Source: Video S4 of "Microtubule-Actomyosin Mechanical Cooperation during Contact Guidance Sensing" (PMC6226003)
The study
The authors put cancer cells on collagen-coated surfaces with aligned lines or nanoscale ridges and grooves, and use drugs against microtubules, myosin or actin regulators to ask how cells sense the direction of such cues.

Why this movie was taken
It is the live view of cells on the nanotextured surface with microtubules disrupted by nocodazole (0.1 µM in the methods; drugs were added 5-10 min before cells met the substrate and kept on throughout). A separate movie shows cells with intact microtubules. The cells are most likely MDA-MB-231 human breast carcinoma cells, the paper's main line. It is a single panel of transmitted light (DIC) with no fluorescent marker; the fine, near-vertical stripes are the textured substrate. The printed clock runs from 00:00:00 to 01:47:25 (apparently h:min:s), about 50 frames, so roughly 2 min apart. How long after plating filming began is not stated. Scale bar 50 µm.

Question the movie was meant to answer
When microtubules are disrupted, what shape do cells take on the grooves, how do their edges behave, and how do shape and orientation change, if at all, over time?

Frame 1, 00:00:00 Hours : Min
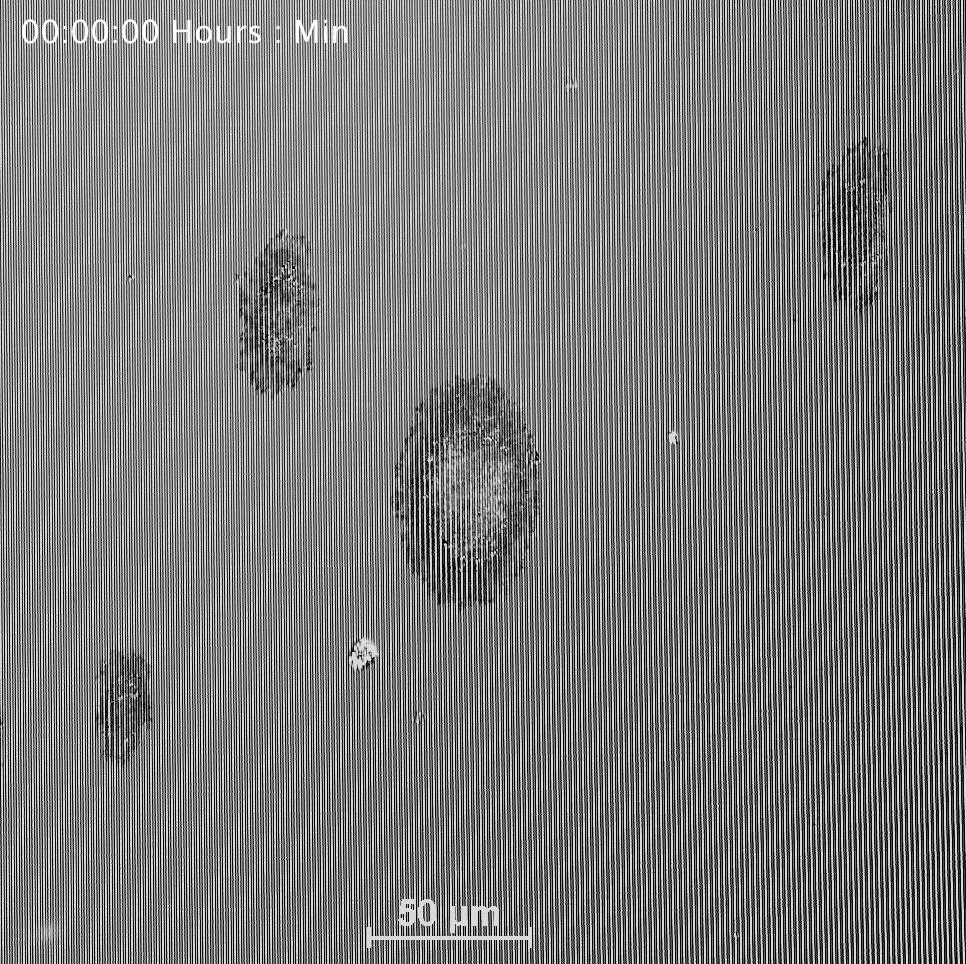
These are probably MDA-MB-231 breast carcinoma cells on collagen-coated ridges and grooves, which give them a directional cue without a chemical gradient. Such a cell normally grips collagen through integrins, pushes its edge out by actin polymerization and pulls on its adhesions with myosin II. Ridges can bias where adhesions and actin bundles form, so the cell elongates along them, while microtubules help sustain polarity and turn adhesions over. Nocodazole disrupts microtubules; in other cells this releases GEF-H1, which activates RhoA and raises contractility. The experiment asks whether actin, myosin and adhesions alone can read the grooves, and how the edges behave.

The four cells are already attached, spread and elongated parallel to the grooves, so alignment evidently does not require an intact microtubule network. The largest cell is a broad oval, about 70 by 45 µm, whose paler centre is probably the thicker nuclear region within a thin lamella; the other three are smaller and narrower, about twice as long as wide. Their margins are finely serrated, with short points following the ridges at both ends, suggesting that protrusion or adhesion is guided locally. No cell has an obvious single front or long tail. One frame cannot show whether the edges are advancing, retracting or holding still.

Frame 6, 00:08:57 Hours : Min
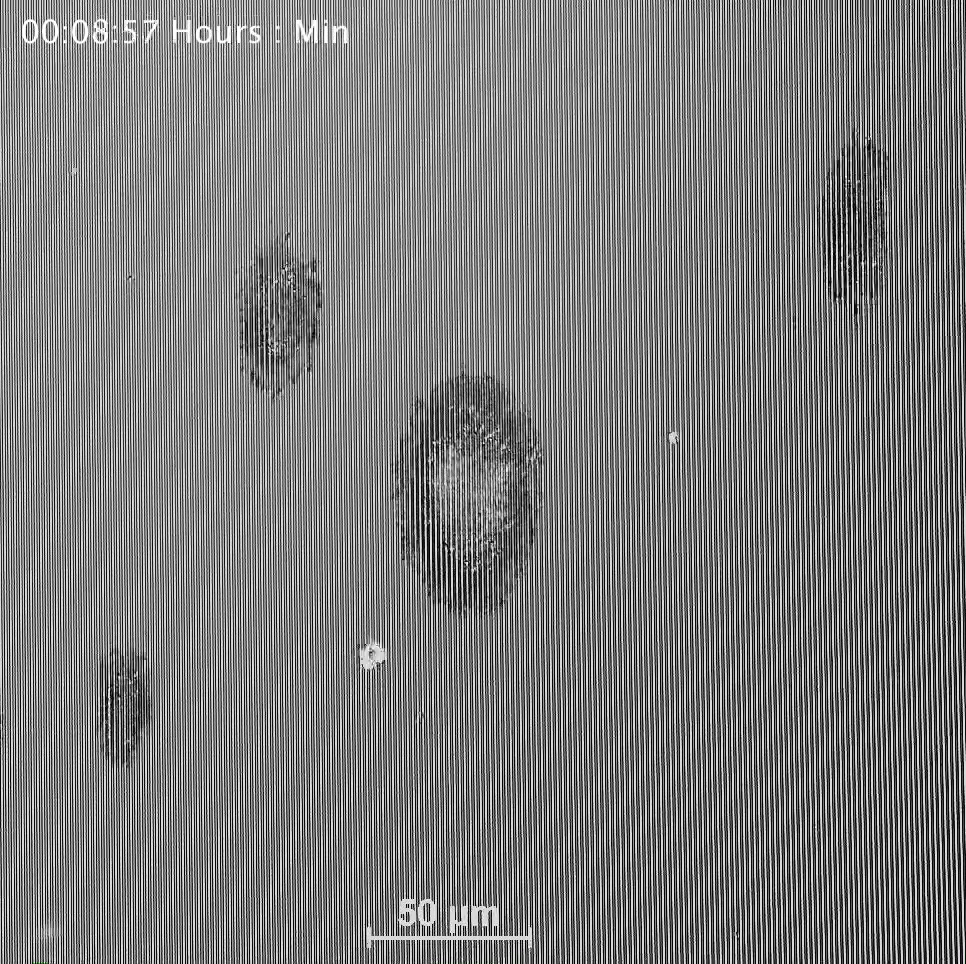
The cells are remodelling their edges piecemeal while their bodies stay put: over nine minutes none translocates or turns away from the grooves. The cell just up and left of the largest one shows this best. Its lower end narrows from blunt to tapered within the first four to five minutes, its tip advancing about 3-4 µm before slipping almost all the way back, while its upper end becomes more ragged and one upper flank bulges slightly. The far-right cell carries fine points a few micrometres further along the ridges at both ends. The largest cell has the steadiest gain: it lengthens from about 72 to 75 µm along the grooves with no change in width, so it is probably still spreading in the groove direction.

Probably actin polymerization pushes short protrusions along individual ridges, where adhesions can stabilize them, while myosin tension pulls the edge in between them; some points could instead be retraction fibres left behind. With activity at both ends and no lasting winner, a stable front does not form, consistent with weakened polarity after microtubule loss, though this interval is too short to prove it. Any nocodazole-driven contractility has not collapsed these cells.

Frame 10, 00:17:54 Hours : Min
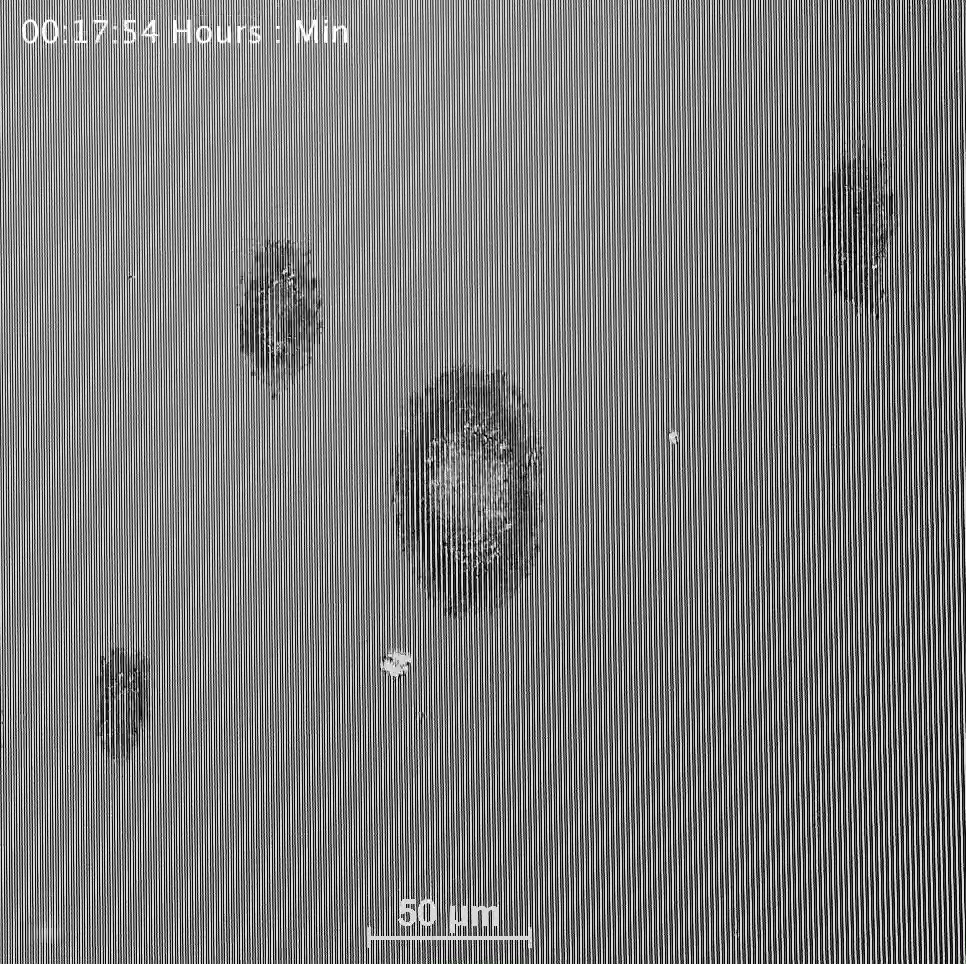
The cells keep exchanging gain and loss at their edges, mostly along the grooves, without turning that activity into travel. In the far-right cell, the upper end gives up roughly 4 µm, mainly between about 13 and 16 minutes, while a new point extends from the lower right flank and replaces the earlier, more central lower tip. The largest cell gains about 2 µm at its upper end, with its lower end nearly fixed. The cell up and left of it loses its long upper points, while its lower tip blunts and then tapers again. The lower-left cell shortens slightly.

Local adhesion release under myosin tension probably allows these quick withdrawals, while actin rebuilds protrusions at other sites along the ridges. The far-right cell's simultaneous loss and gain hints at mechanical coupling between its ends, but independent edge fluctuations would look similar. Alignment persists through this turnover, supporting ongoing guidance by the ridges without intact microtubules, although no untreated cell is here for comparison.

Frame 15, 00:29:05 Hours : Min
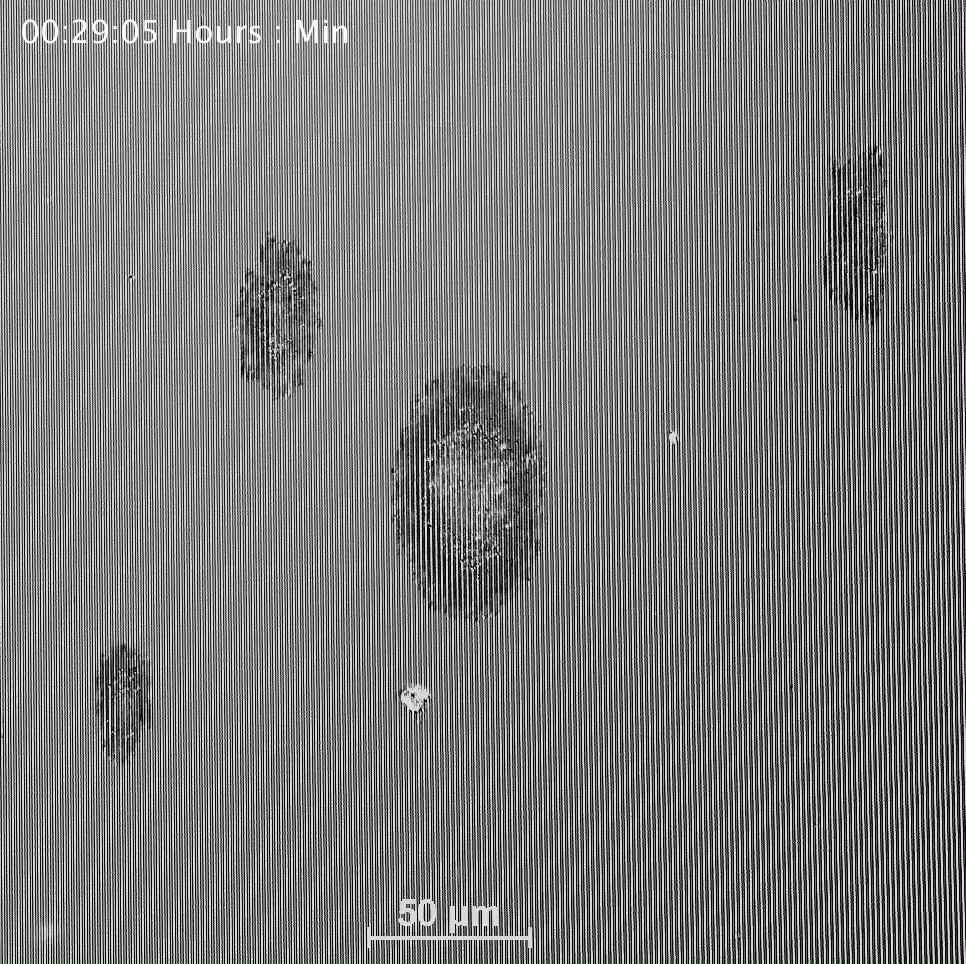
The two most active cells now probe across the grooves as well as along them, but the sideways gains do not last. The far-right cell pushes out its right flank until about 22-25 minutes, still holds a shrinking point there at 27 and clears most of it by 29. As the flank comes in, its lower end extends about 4 µm along the ridges, mostly after 25 minutes, and its upper end squares off toward the right edge, so the cell finishes narrower, straighter-sided and about 5 µm longer. The cell up and left of the largest bulges on its left flank at about the same time and largely withdraws it by 29 minutes, while its tapered lower end becomes broad and ragged and its upper end gains about 2 µm.

This suggests the ridges do not forbid sideways protrusion; adhesions and actin bundles along them probably survive tension better, so selective stabilization would restore alignment. Directional contraction of ridge-aligned bundles could also narrow the flanks, and membrane or actin freed from the flank could feed the lengthening end.

The lower-left cell regains about 2 µm, so its earlier shortening was a fluctuation, and the largest barely changes. Still no cell commits to a front.

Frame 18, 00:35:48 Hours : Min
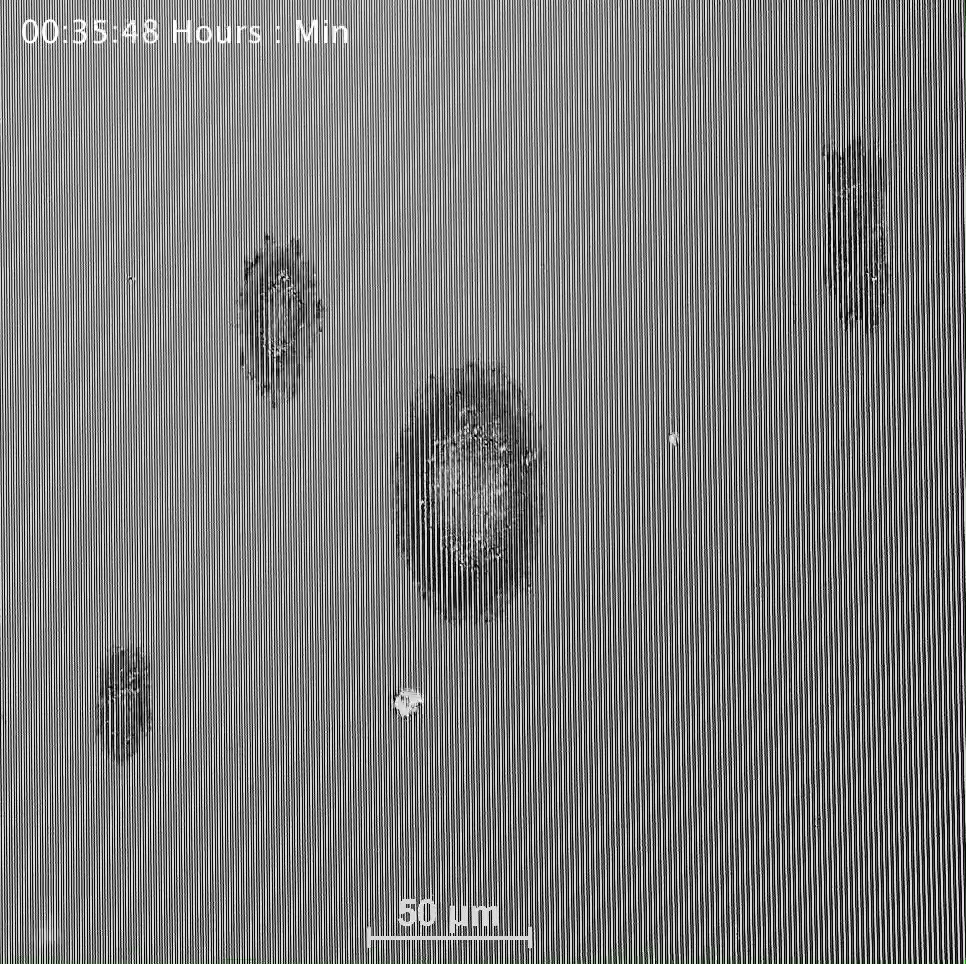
The far-right cell is stretching along the grooves from both ends at once, a stronger elongation than its earlier swapping of tips. Its lower end gains most of its roughly 3 µm by 31 minutes. The upper end adds a similar amount more slowly, with the leading point shifting from the right edge to the left. The cell reaches about 60 µm with hardly any change in width, so this is probably actin-driven extension along ridges, not sideways squeezing alone. The bright granules near its lower end have also moved a few micrometres down, so the stretch seems to reach the cell body and is not confined to the rim. Growth at both ends argues against the ends simply trading gain for loss, and gives elongation without a front.

The cell up and left of the largest converts its broad, ragged lower end back to a taper, extending about 4 µm after 31 minutes. Its paler centre stands out more, perhaps because the surrounding lamella thins, though a focus change could do the same. The lower-left cell holds its shape and the largest adds about 2 µm in length, both aligned, so edge activity varies between cells under the same drug.

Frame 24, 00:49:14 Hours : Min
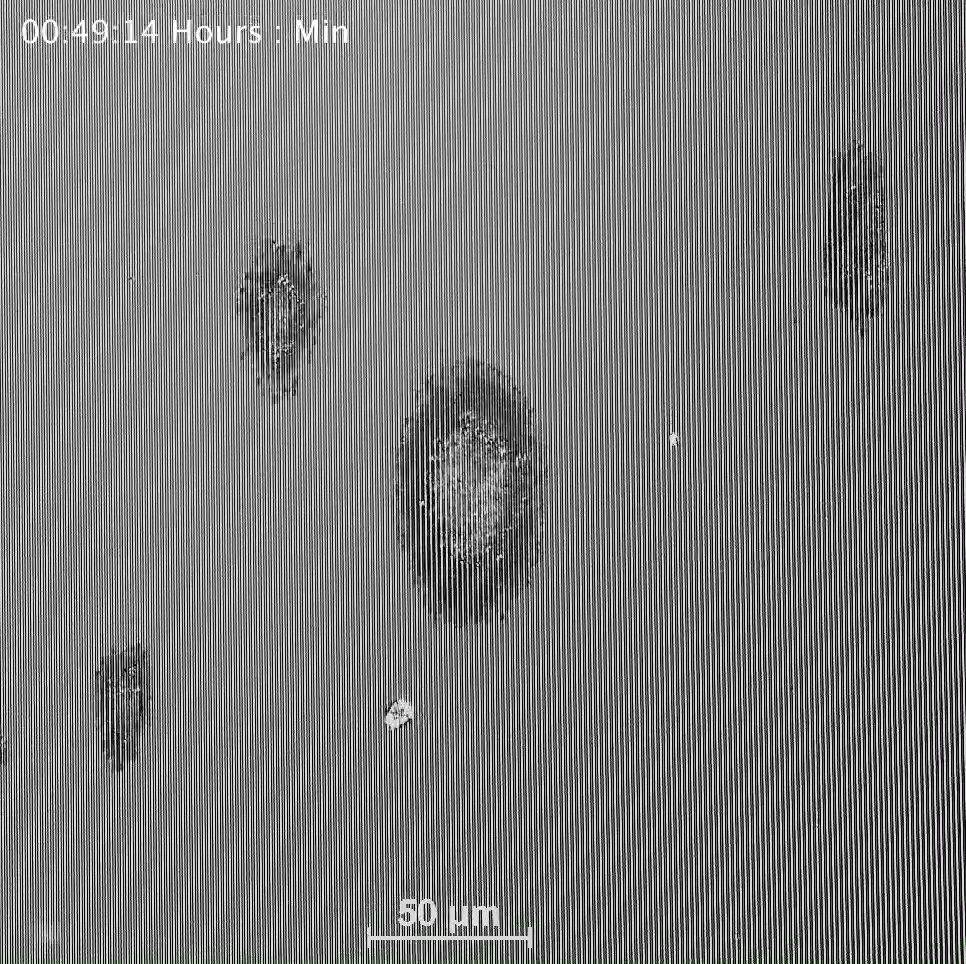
The cell up and left of the largest again probes across the grooves and again fails to keep the gain. Its right flank pushes out a blunt point from about 38 minutes, and an upper-left point and a ragged left flank follow by 40-45. By 47-49 all are largely withdrawn and its aligned outline returns. This repeat strengthens the idea that sideways protrusions form but are poorly stabilized, perhaps because adhesions across ridges hold less well under myosin tension.

The far-right cell's two-ended stretch does not hold steady. Its lower end withdraws about 5 µm by 45 minutes while its upper end creeps forward until about 40-42; then the upper end retreats about 3 µm and becomes rounded, while the lower end pushes out again to a point. Length dips to about 56 µm and returns to nearly 60, so the ends move out of step, as they would if each edge balanced protrusion and adhesion for itself. The lower-left cell lengthens about 3 µm, mostly at its lower end and by 40 minutes, and keeps it.

The largest cell stays aligned and is now about 83 µm long, up from about 72 µm at the start with almost the same width, so beneath these quick fluctuations it is spreading slowly along the grooves. A fifth cell's edge enters the view beside the lower-left cell, too little to judge its movement.

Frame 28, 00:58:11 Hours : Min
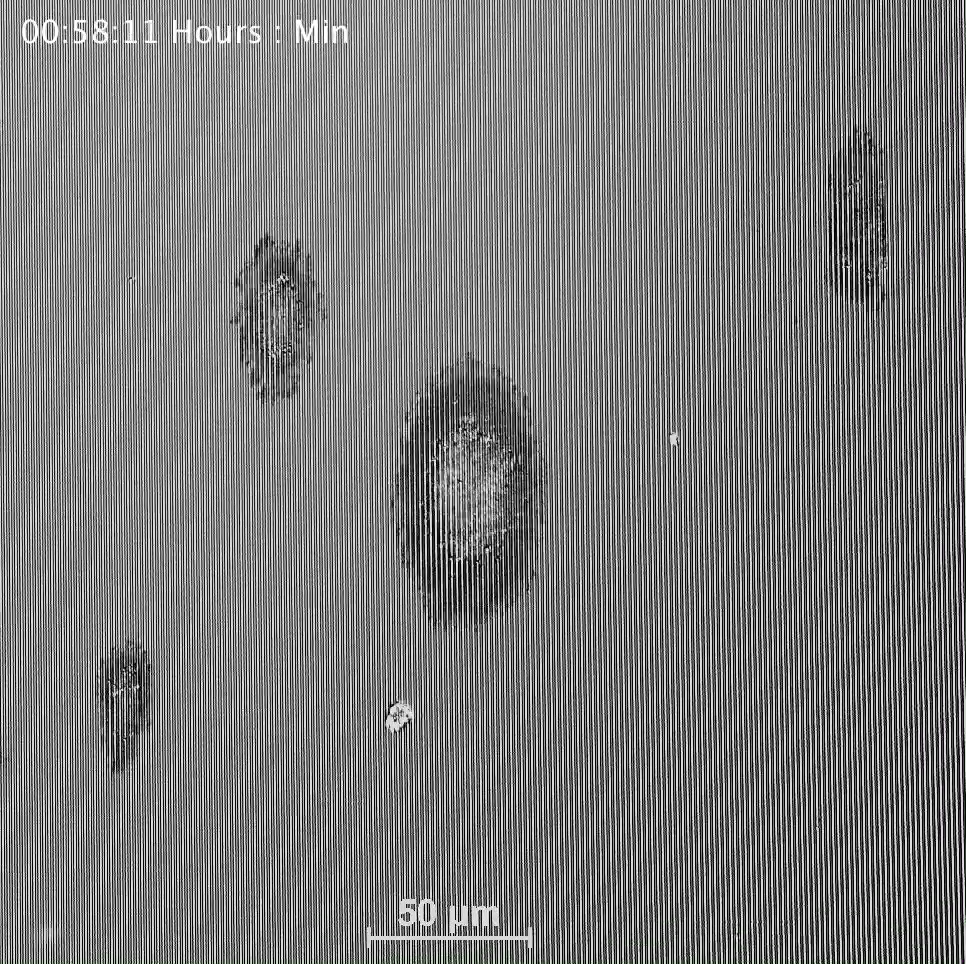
The far-right cell now moves its outline along the grooves, the first clear step of this kind. Its upper end advances about 5 µm, mostly by 56 minutes. Its lower end gives up about 8 µm, with the largest withdrawal in the last two minutes, and the pointed tip becomes a blunt, angled edge. Extension ahead of rear release resembles a migration step: actin probably pushes the upper edge along the ridges, and myosin tension then frees the weaker adhesions behind. Polarity can thus arise briefly without intact microtubules, but this upper end retreated earlier and the interior has not clearly followed, so sustained migration is unproven.

The cell up and left of the largest keeps small sideways points on both flanks but stays aligned. The largest cell gains about 2 µm in length, and the lower-left cell lengthens slightly and tapers below. Activity remains cell-specific, and no cell rounds up or turns. Only a thin sliver of the fifth cell is still in view.

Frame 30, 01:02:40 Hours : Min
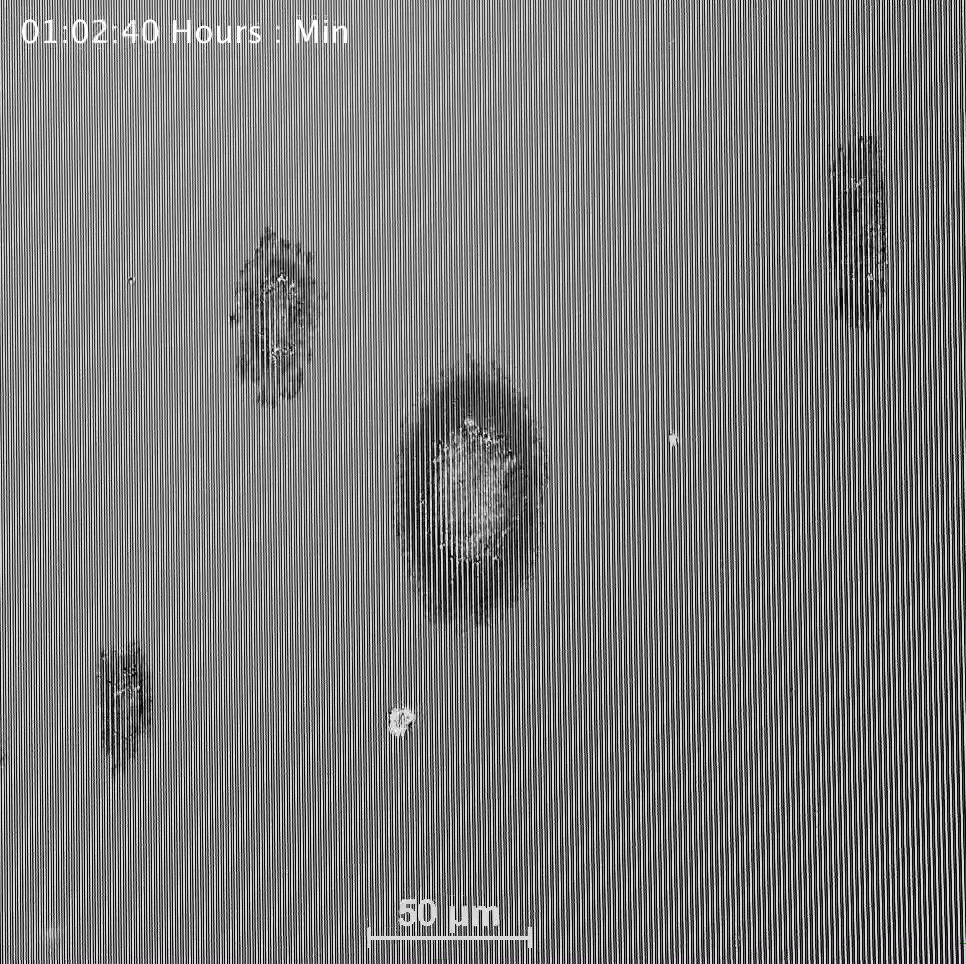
The far-right cell undoes its apparent migration step. Its lower end pushes back out about 6-7 µm along the grooves, at a roughly steady 1.5 µm per minute, while its upper end retreats about 2-3 µm. The blunt, angled lower edge becomes a fuller, more even end, and the cell lengthens to about 60 µm within the same narrow track. The earlier rear release therefore looks more like one phase of back-and-forth edge motion than the start of migration. Actin can probably restart protrusion at a recently retracted end because no lasting front-rear polarity suppresses it; microtubule loss may contribute, but there is no untreated cell here to test that.

The cell up and left of the largest gains 1-2 µm at its pointed upper end and broadens into ragged projections at its lower left. The lower-left cell squares off its upper end by filling in the left corner. The largest cell scarcely changes, and all four remain aligned.

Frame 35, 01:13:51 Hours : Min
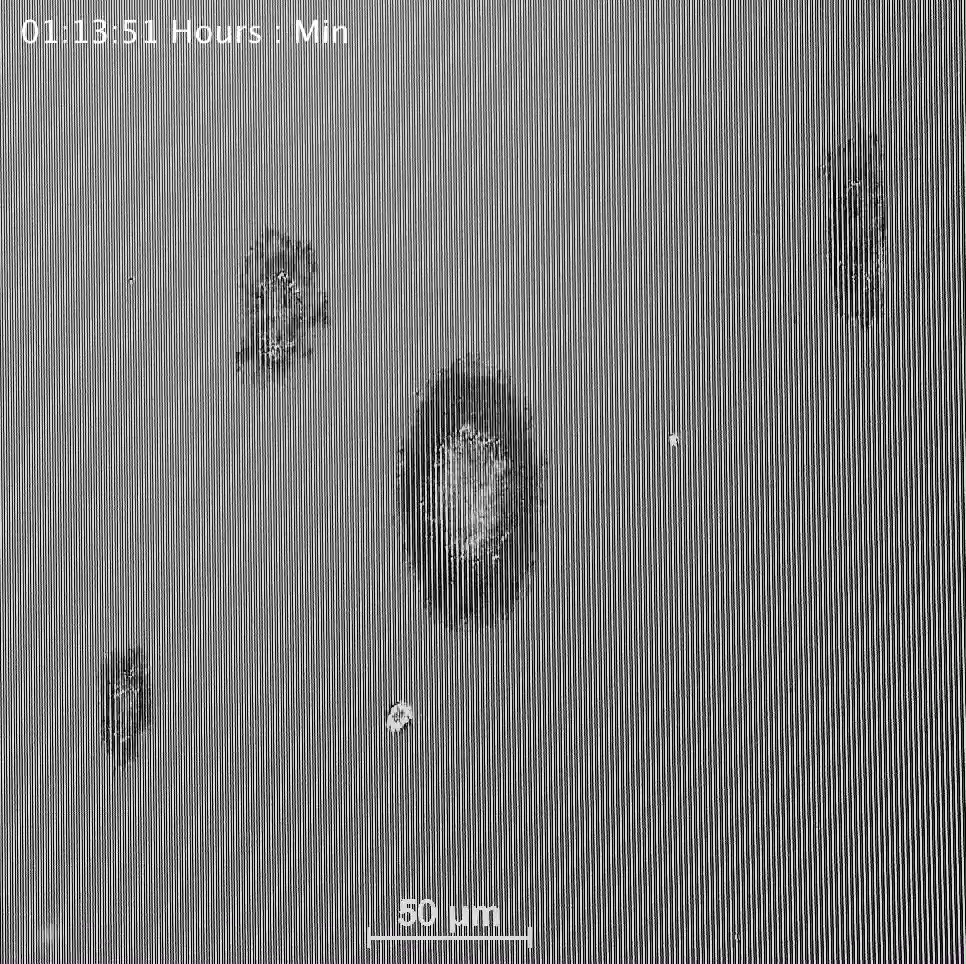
The cell up and left of the largest now loses some of its elongation. Its lower end begins to thin and give way between about 1:05 and 1:09, then keeps pulling up, by roughly 6 µm in all and somewhat faster in the last two minutes, leaving a ragged spur at the lower left. Meanwhile its right flank pushes a blunt projection across the grooves from about 1:07-1:09, while part of its left flank withdraws. Length falls from about 55 to 48 µm with little change in overall width.

The progressive loss fits myosin tension peeling adhesions at the lower end one after another, though failed actin assembly there could contribute. The right-flank projection has lasted longer than a brief flicker, so whether it is kept will test my idea that sideways gains are poorly stabilized.

The far-right cell stays near 60 µm long as its lower end tapers again and a small point emerges at its upper left. The lower-left cell reshapes its upper end and shortens by a few micrometres, and the largest cell is essentially unchanged. All four bodies remain aligned and in place.

